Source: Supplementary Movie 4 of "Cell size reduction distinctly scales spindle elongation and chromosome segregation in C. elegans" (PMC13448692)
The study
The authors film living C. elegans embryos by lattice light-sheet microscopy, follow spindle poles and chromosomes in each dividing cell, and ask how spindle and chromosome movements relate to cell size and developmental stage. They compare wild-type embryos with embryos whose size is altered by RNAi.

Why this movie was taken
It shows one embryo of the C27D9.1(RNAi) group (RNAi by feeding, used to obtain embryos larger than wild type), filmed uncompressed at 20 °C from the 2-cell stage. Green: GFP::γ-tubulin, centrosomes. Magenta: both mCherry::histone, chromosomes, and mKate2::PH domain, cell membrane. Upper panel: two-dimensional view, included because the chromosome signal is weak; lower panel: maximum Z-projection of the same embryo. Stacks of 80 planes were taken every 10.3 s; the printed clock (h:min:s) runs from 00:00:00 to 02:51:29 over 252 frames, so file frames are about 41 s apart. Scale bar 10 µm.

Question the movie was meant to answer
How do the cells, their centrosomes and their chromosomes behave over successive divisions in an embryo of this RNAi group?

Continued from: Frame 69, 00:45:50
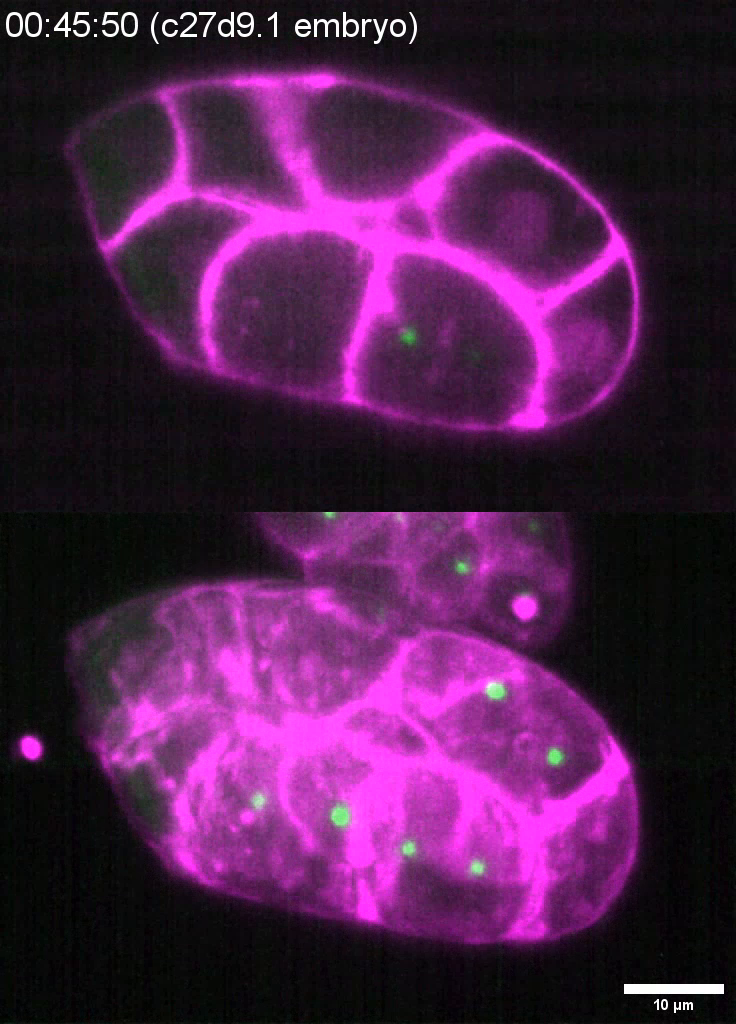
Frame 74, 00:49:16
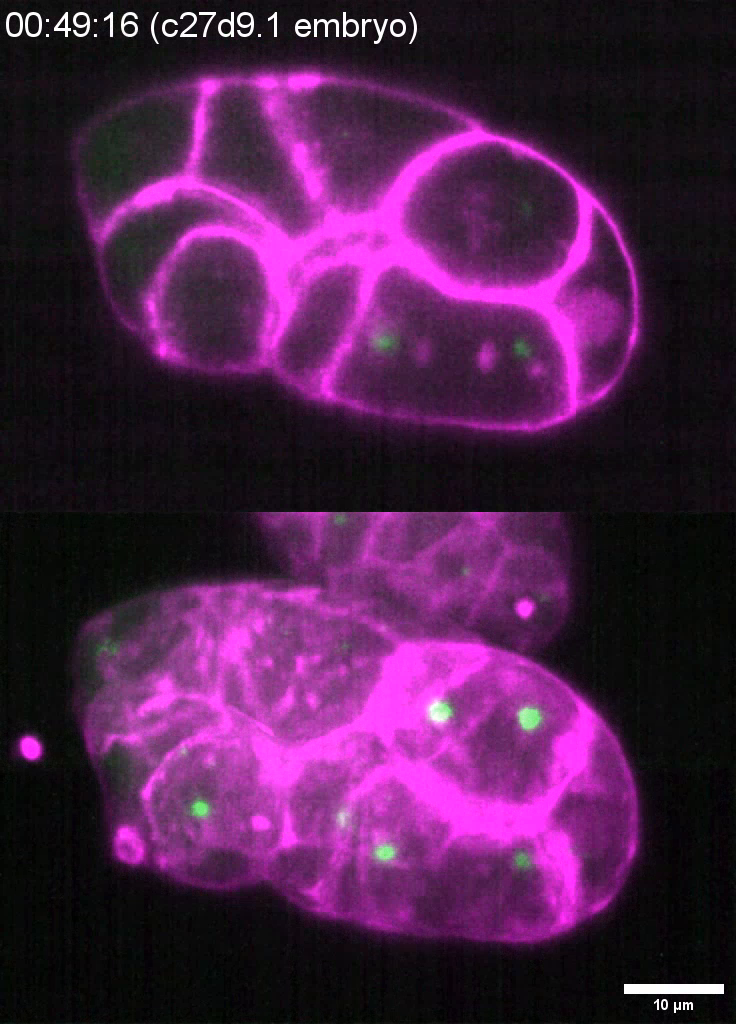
MS divides along the embryo's length, with E following about 1.5 minutes behind. MS's poles separate from about 8 to 11 µm by 46:31, suggesting anaphase onset around 46:00, then slow to about 14 µm. A furrow starts from the AB side at 47:12, joins from the free surface at 47:53, and has nearly sealed in the section by 48:34. The rounded anterior daughter is presumably MSa, the narrower one MSp; the size difference may come from where the section cuts.

E's plate sharpens at 46:31 and splits by 47:53. Its sister masses lie about 6 µm apart at 49:16, while its poles move from about 7 to 14 µm apart, so anaphase A and spindle elongation probably overlap. E lengthens but has not furrowed.

C rounds, compressing P3. Its poles stay about 9 µm apart but swing from oblique to nearly lengthwise as γ-tubulin brightens. By 49:16 its diffuse nucleus has turned granular, suggesting nuclear envelope breakdown and prometaphase. P3 remains without clear foci.

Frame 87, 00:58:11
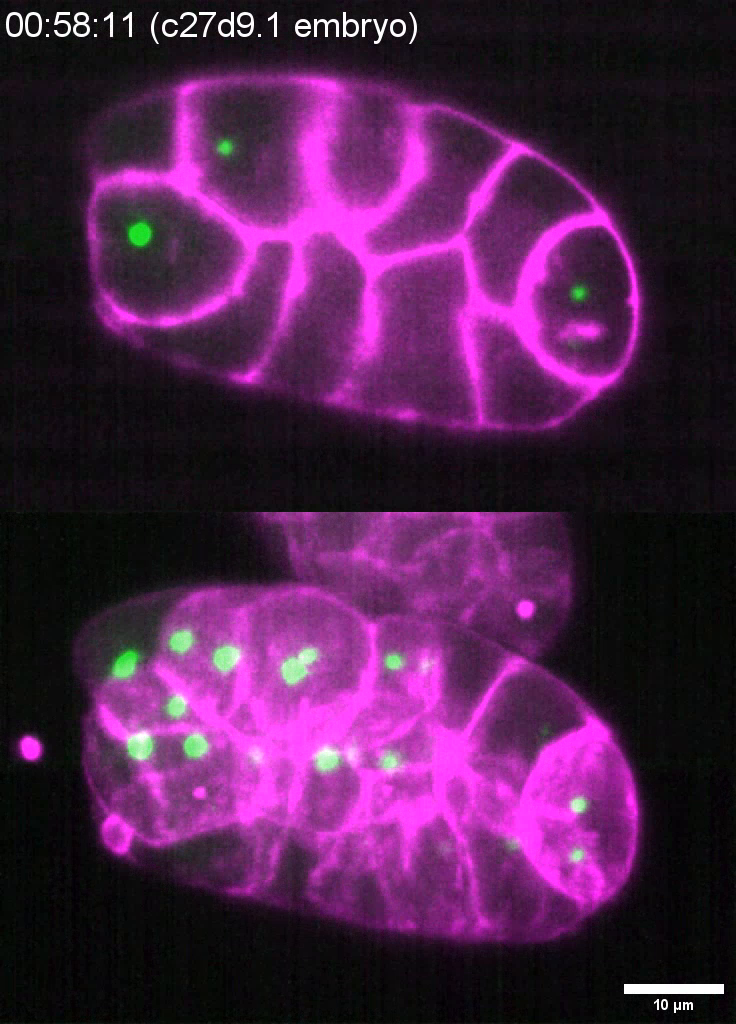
E and then C finish dividing, while the AB lineage starts its next mitosis together and P3 finally enters its own. E's furrow starts from the free surface at 49:57 and seals in the section by 52:00, presumably giving Ea and Ep. C has a metaphase plate at 50:38 with poles only 7 µm apart, down from 9 µm. Its spindle then lengthens to about 14 µm by 54:04, as a furrow that dents the free surface at 53:23 cuts in beside a transient bulge, probably squeezed out by the contracting cortex. The partition is essentially complete by 56:49.

P3's foci appear around 52:00 and reach about 9.5 µm apart around a still-diffuse nucleus. Histone turns granular at 55:26, and by 58:11 forms a plate with poles only 5 µm apart. Rounded P3 now pushes into its neighbours. An anterior AB-derived cell's poles also approach, from 8 to under 6 µm. This recurrence favours real spindle shortening after nuclear envelope breakdown, though tilt could contribute. Strong γ-tubulin recruitment and rounding mark mitosis across the AB cells, with no furrows yet.

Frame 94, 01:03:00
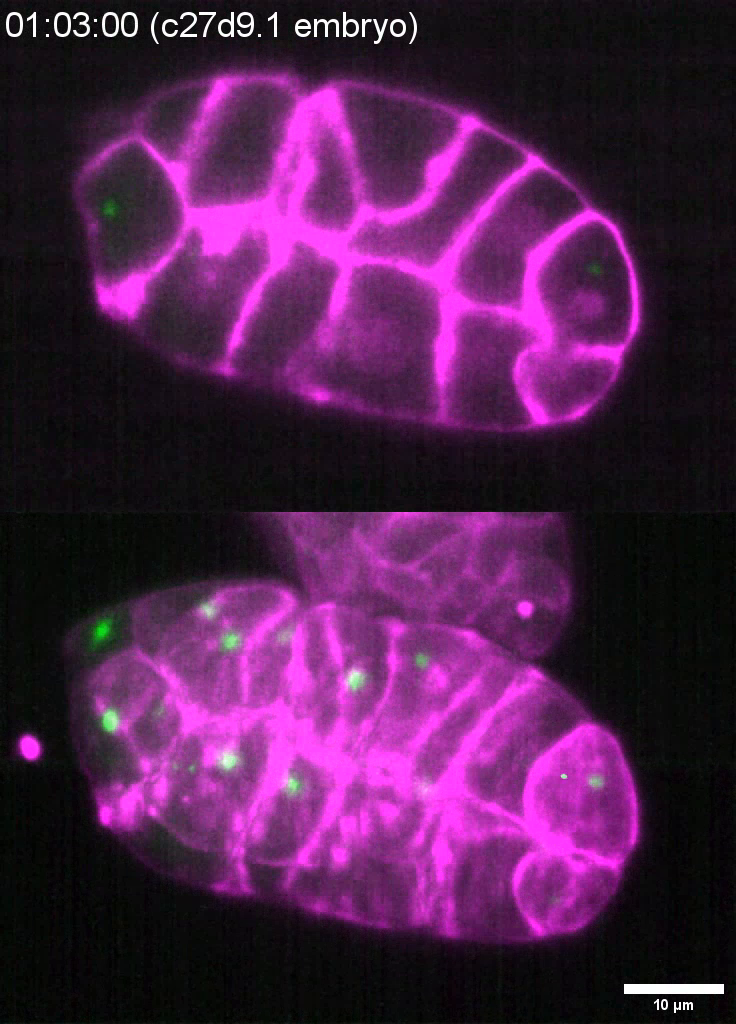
P3 divides unequally, presumably into D and the primordial germ cell precursor P4, while the AB lineage passes through near-synchronous anaphase toward a presumed 16 cells. P3's plate begins to split around 59:34. By 1:00:56 its chromatid masses lie about 7 µm apart and its poles about 12 µm, so the spindle rebounds from only 5 µm in under three minutes. A furrow deepens by 1:01:37, strongly from the free surface, and a partition crosses the section one frame later. The smaller daughter lies toward E's descendants, as wild-type P4 does. Its pole signal fades first, perhaps another centrosome asymmetry, though depth could contribute.

The leading anterior AB cell's poles jump from under 6 to 11 µm by 59:34, then plateau near 13 µm. Hazy membrane divides it by 1:00:56, probably an oblique furrow. Dimming γ-tubulin and straightening AB boundaries suggest mitotic exit and falling cortical tension. The MS and E daughters show no clear mitotic foci.

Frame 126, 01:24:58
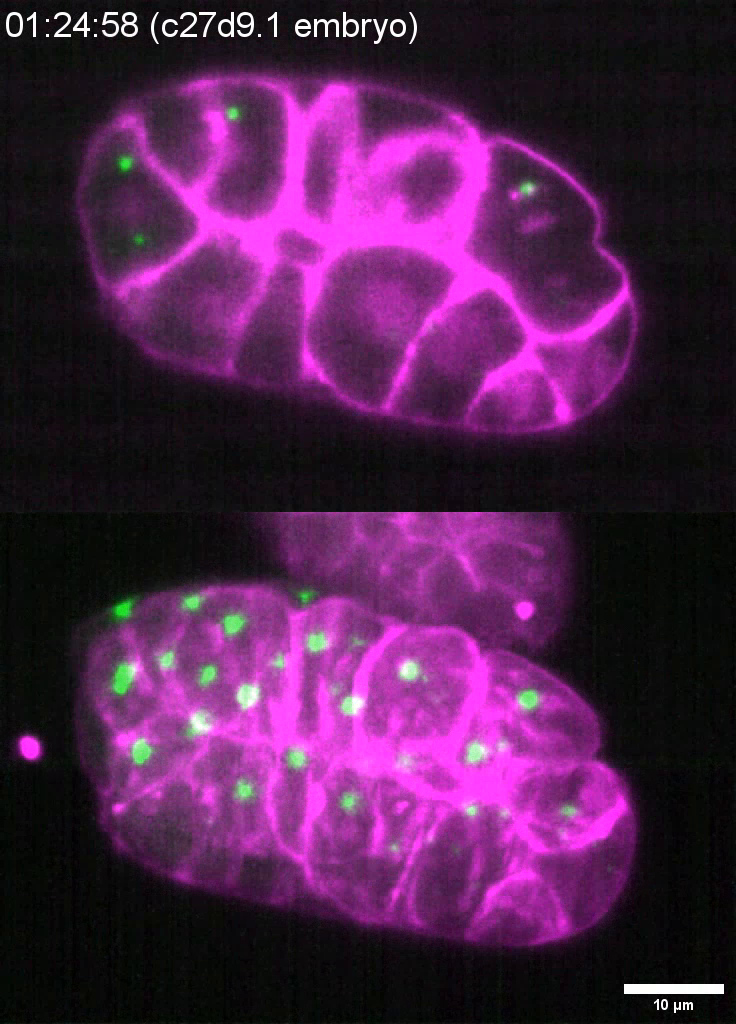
The somatic lineages run through mitosis in turn, first the presumed MS daughters, then the C daughters, then AB, while E's daughters stay behind. γ-Tubulin brightens in both MS daughters by 1:10:33. One pole pair closes from about 8 to 6 µm by 1:11:55 and spreads to nearly 10 µm by 1:13:18; the other spreads from 4 µm at 1:12:36 to about 10 µm by 1:15:21. Fading foci and new partitions by 1:17:25 suggest exit.

The C daughters round up together. The posterior one has poles 7.5 µm apart around a diffuse nucleus at 1:17:25, then 6 µm around a plate at 1:21:32, and 12 µm by 1:24:58, with chromatid masses about 6 µm apart and a furrow from the free surface. Its sister's poles also approach, from about 7.5 to 6 µm, and then spread, again favouring real shortening after nuclear envelope breakdown.

Many AB cells now carry bright paired centrosomes, the anterior one around a diffuse nucleus, suggesting prophase. They re-enter at least 24 minutes after their last anaphase, so cycles are lengthening. Ea and Ep keep diffuse nuclei without prominent foci; wild type adds a gap phase here before gastrulation. Ea's inward bulge may be early ingression or passive squeezing. P4 stays quiet.

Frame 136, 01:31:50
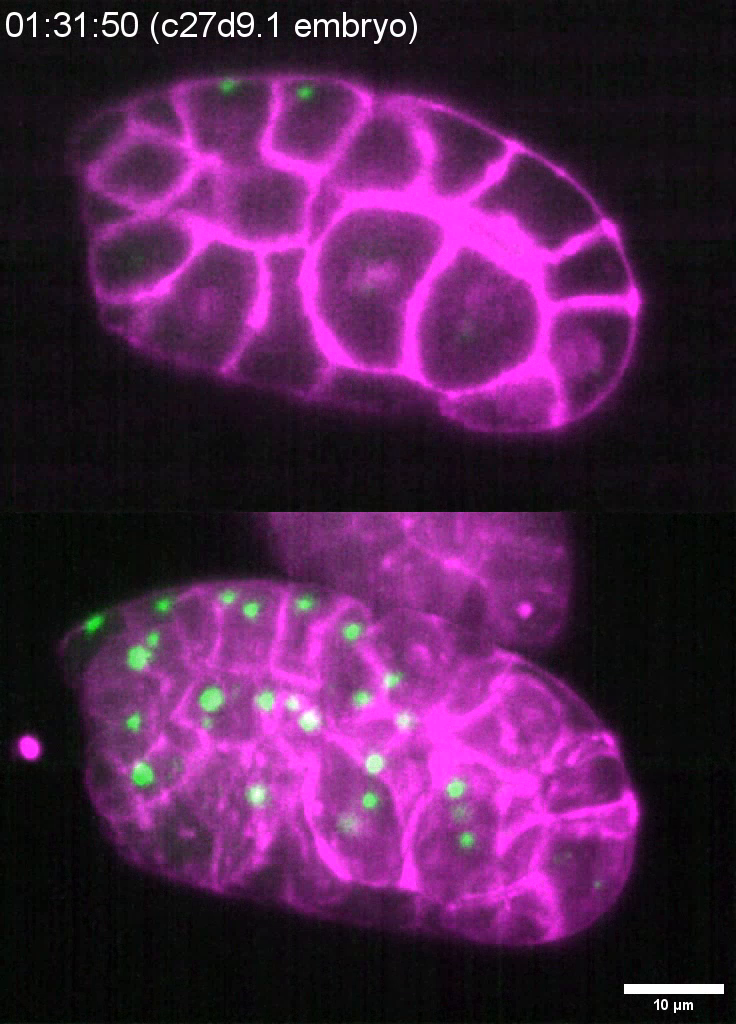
Gastrulation appears to be under way: Ea and Ep withdraw from the ventral surface as they enter mitosis. Ea keeps its broad ventral face through 1:28:24, but by 1:31:50 this face lies about 4 µm deeper, with a faint layer outside it, probably spreading neighbours. In wild type, apical actomyosin contraction drives this internalization; mitotic rounding and squeezing by dividing neighbours could also contribute here. Ep's weak foci flank a diffuse nucleus about 7 µm apart at 1:28:24, suggesting prophase, and Ea's histone is a compact bar by 1:31:50. This is about 40 minutes after E divided, consistent with a lengthened cycle.

The AB lineage divides toward a presumed 32 cells. The anterior cell's poles approach from about 7.5 to 5.5 µm around a plate by 1:28:24; the cell then elongates, and new partitions replace it by 1:31:50. The posterior C daughter's furrow advances slowly and seals after 1:30:28, although its nuclei already look diffuse by 1:26:20. P4 remains quiet.

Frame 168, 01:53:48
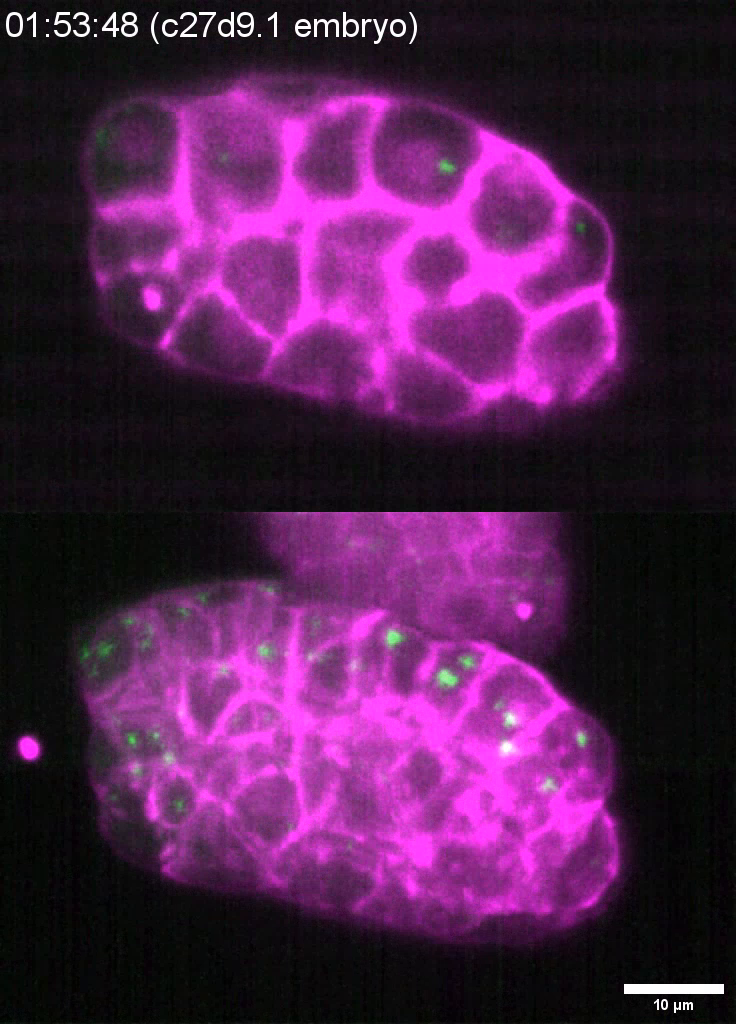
Gastrulation continues as the endoderm precursors divide inside the embryo. By 1:35:16 smaller profiles replace Ea, probably its daughters, while Ep is round with compact histone at its centre. Ep in turn gives way to smaller profiles by 1:39:23. By 1:53:48 a row of ventral cells separates the deep cells from the surface, consistent with neighbours closing over them, although rotation of the embryo through the section could contribute.

The lineage clocks remain staggered. AB's γ-tubulin fades by 1:39:23 as probable MS descendants mature theirs. One has poles flanking condensed histone at 1:42:49 and is replaced by smaller cells by 1:50:22. The posterior cell, probably D, already carries a γ-tubulin focus from about 1:33, well before it rounds at 1:43-1:46; it then loses its foci and roundness, suggesting mitotic exit, though the partition is not clear.

By 1:53:48 bright foci return in posterior dorsal cells, probably C-derived, and small, ragged foci in anterior AB cells. This suggests renewed centrosome maturation before the next mitoses. P4 can no longer be followed confidently.

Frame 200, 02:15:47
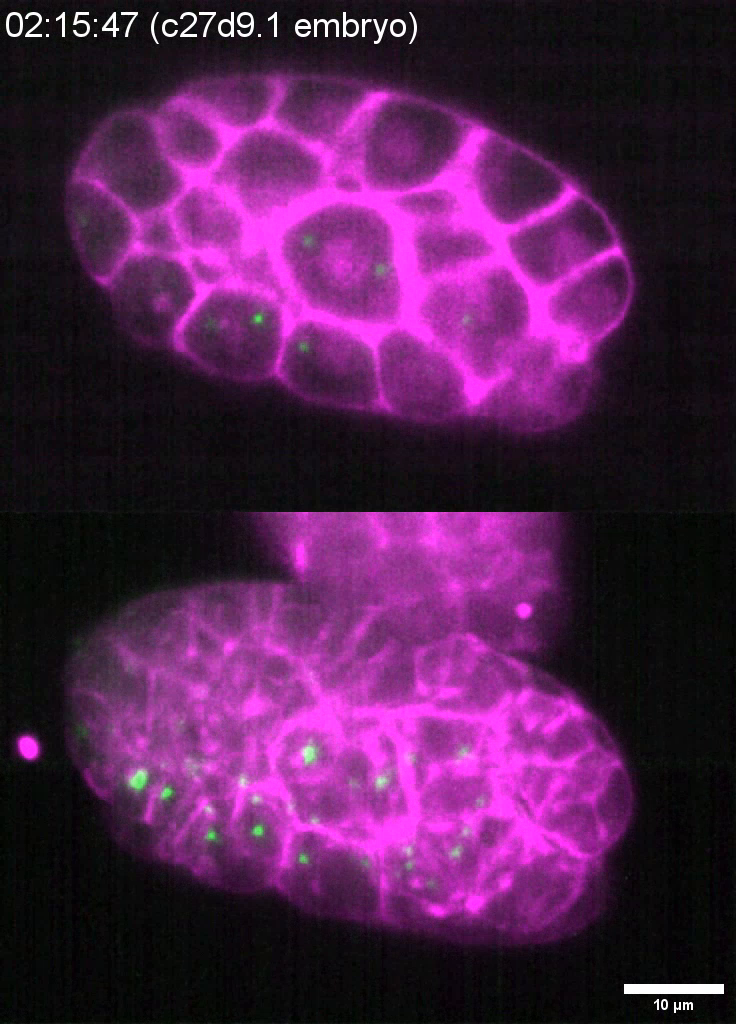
The AB lineage completes another near-synchronous mitosis, presumably toward 64 cells, before deeper and ventral lineages enter theirs. γ-Tubulin brightens across the anterior and dorsal cells by 1:57:14, peaks around 2:01:22, fades by 2:08:14 and is nearly gone by 2:12:21, leaving a mosaic of smaller cells. This wave is centred about 33 minutes after AB's last one, against about 30 for the interval before, so the cycle probably keeps lengthening. Posterior dorsal cells, probably C-derived, divide in the same window: one carries condensed histone beside a strong pole at 1:57:14, and diffuse nuclei dominate there by 2:08:14.

A large deep cell, probably an E descendant about 40 minutes after Ea and Ep divided, then prepares for mitosis. One pole appears at 2:12:21, and by 2:15:47 two flank a diffuse nucleus about 8 µm apart, suggesting prophase. It rounds too, although its enlarging profile could reflect rotation through the section. Anterior ventral cells, perhaps MS-derived, regain bright foci, and one holds compact histone between close poles.

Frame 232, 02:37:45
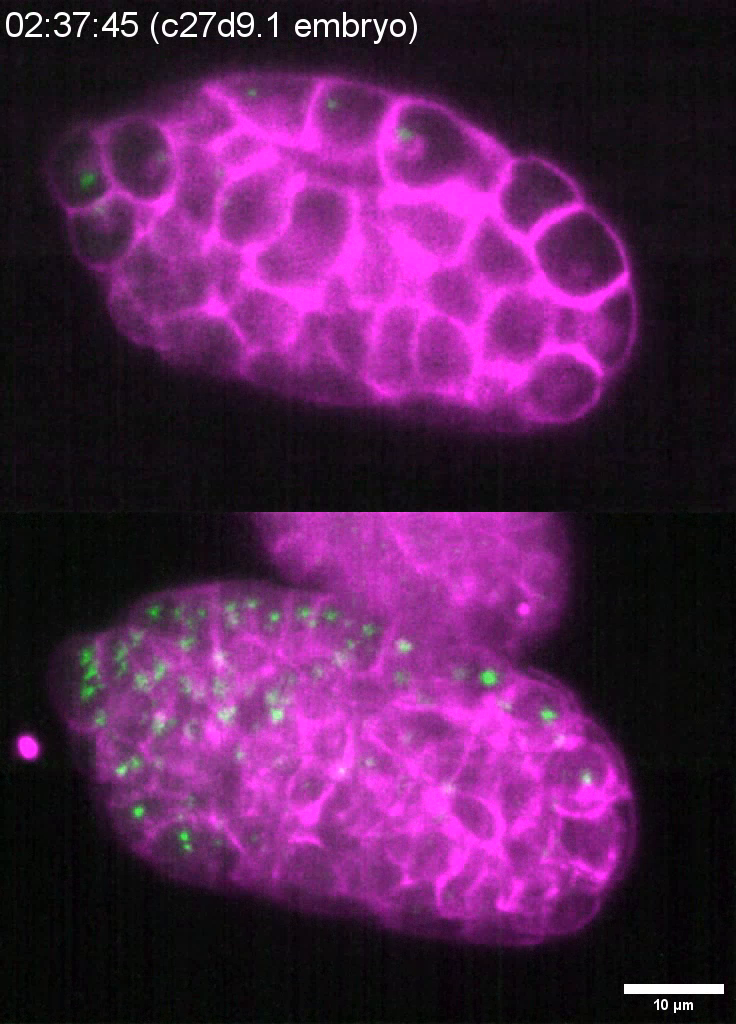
The internal cells finish dividing before the AB surface cells begin another mitotic wave. The large deep cell, probably an E descendant, completes the division it was preparing: its poles draw in from 8 to about 5 µm by 2:18:32 as its histone condenses between them, again favouring shortening after nuclear envelope breakdown. They are back to about 9 µm with two chromatid masses at 2:20:35, so anaphase is under way, and smaller profiles replace the cell by 2:23:20. A second deep cell behind it follows, with granular chromatin, then compact histone beside a pole at 2:23:20. Anterior ventral foci, perhaps MS-derived, fade by 2:26:46.

A posterior ventral cell, possibly D-derived, rounds and carries compact histone at 2:30:12. Posterior dorsal cells, probably C-derived, follow: one condenses its chromosomes at 2:34:19 and probably divides by 2:37:45, when another is condensing.

From 2:30 to 2:37:45, γ-tubulin foci multiply across the anterior and dorsal AB region and anterior cells bulge, suggesting mitotic entry toward a presumed 128 AB cells. This wave comes at least 36 minutes after AB's last peak, versus about 33 between the two waves before, so cycles continue to lengthen.

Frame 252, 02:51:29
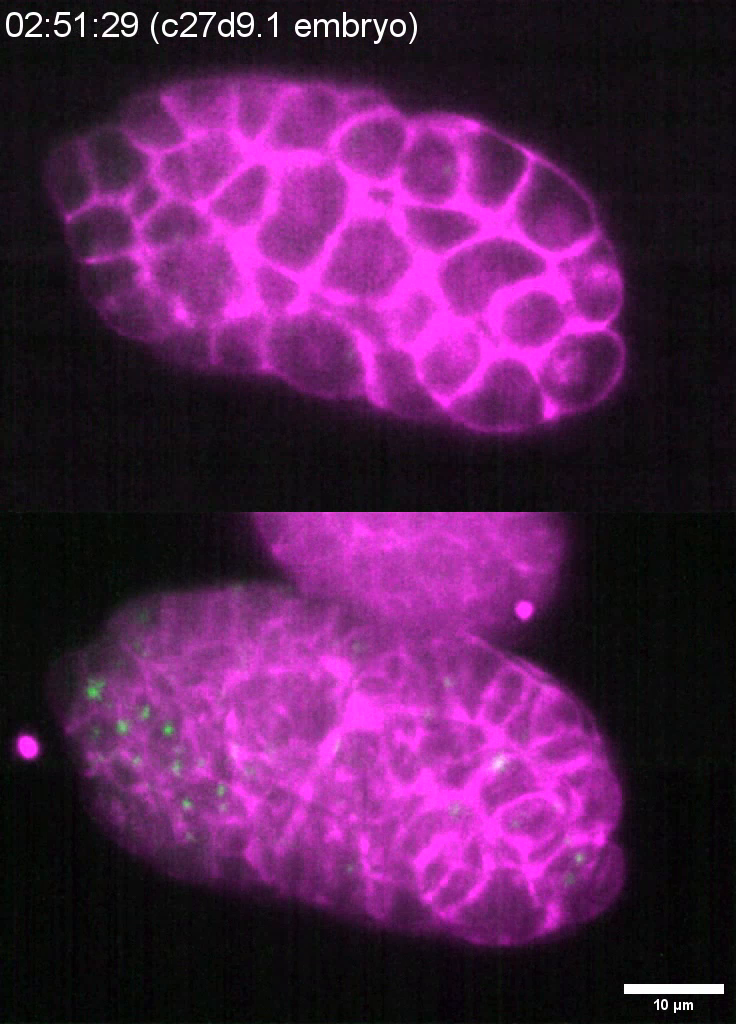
The AB lineage passes through and exits its mitotic wave, presumably toward 128 cells, while deep cells stay in interphase. γ-Tubulin foci remain dense across the anterior and dorsal region until about 2:39:49, thin out by 2:44:37 and are mostly gone by 2:51:29, leaving a mosaic of smaller surface cells. Photobleaching alone would not spare the few anterior foci that are still bright. These may mark late AB cells or MS descendants preparing their next division. The wave is centred about 38 minutes after the last, against roughly 33 before.

A posterior dorsal cell, probably C-derived, holds a pole beside histone in an oval body at 2:46:41; two smaller rounded profiles replace it by 2:49:26, consistent with division. By 2:51:29 a rounded cell at the posterior end has compact histone and nearby foci, suggesting mitosis.

Large central cells, probably including E descendants, keep profiles about 8-11 µm across without clear poles, whereas dorsal cells are about 6 µm. Cell-cycle timing and cell size thus remain lineage-specific, although the shifting section also affects profile size.

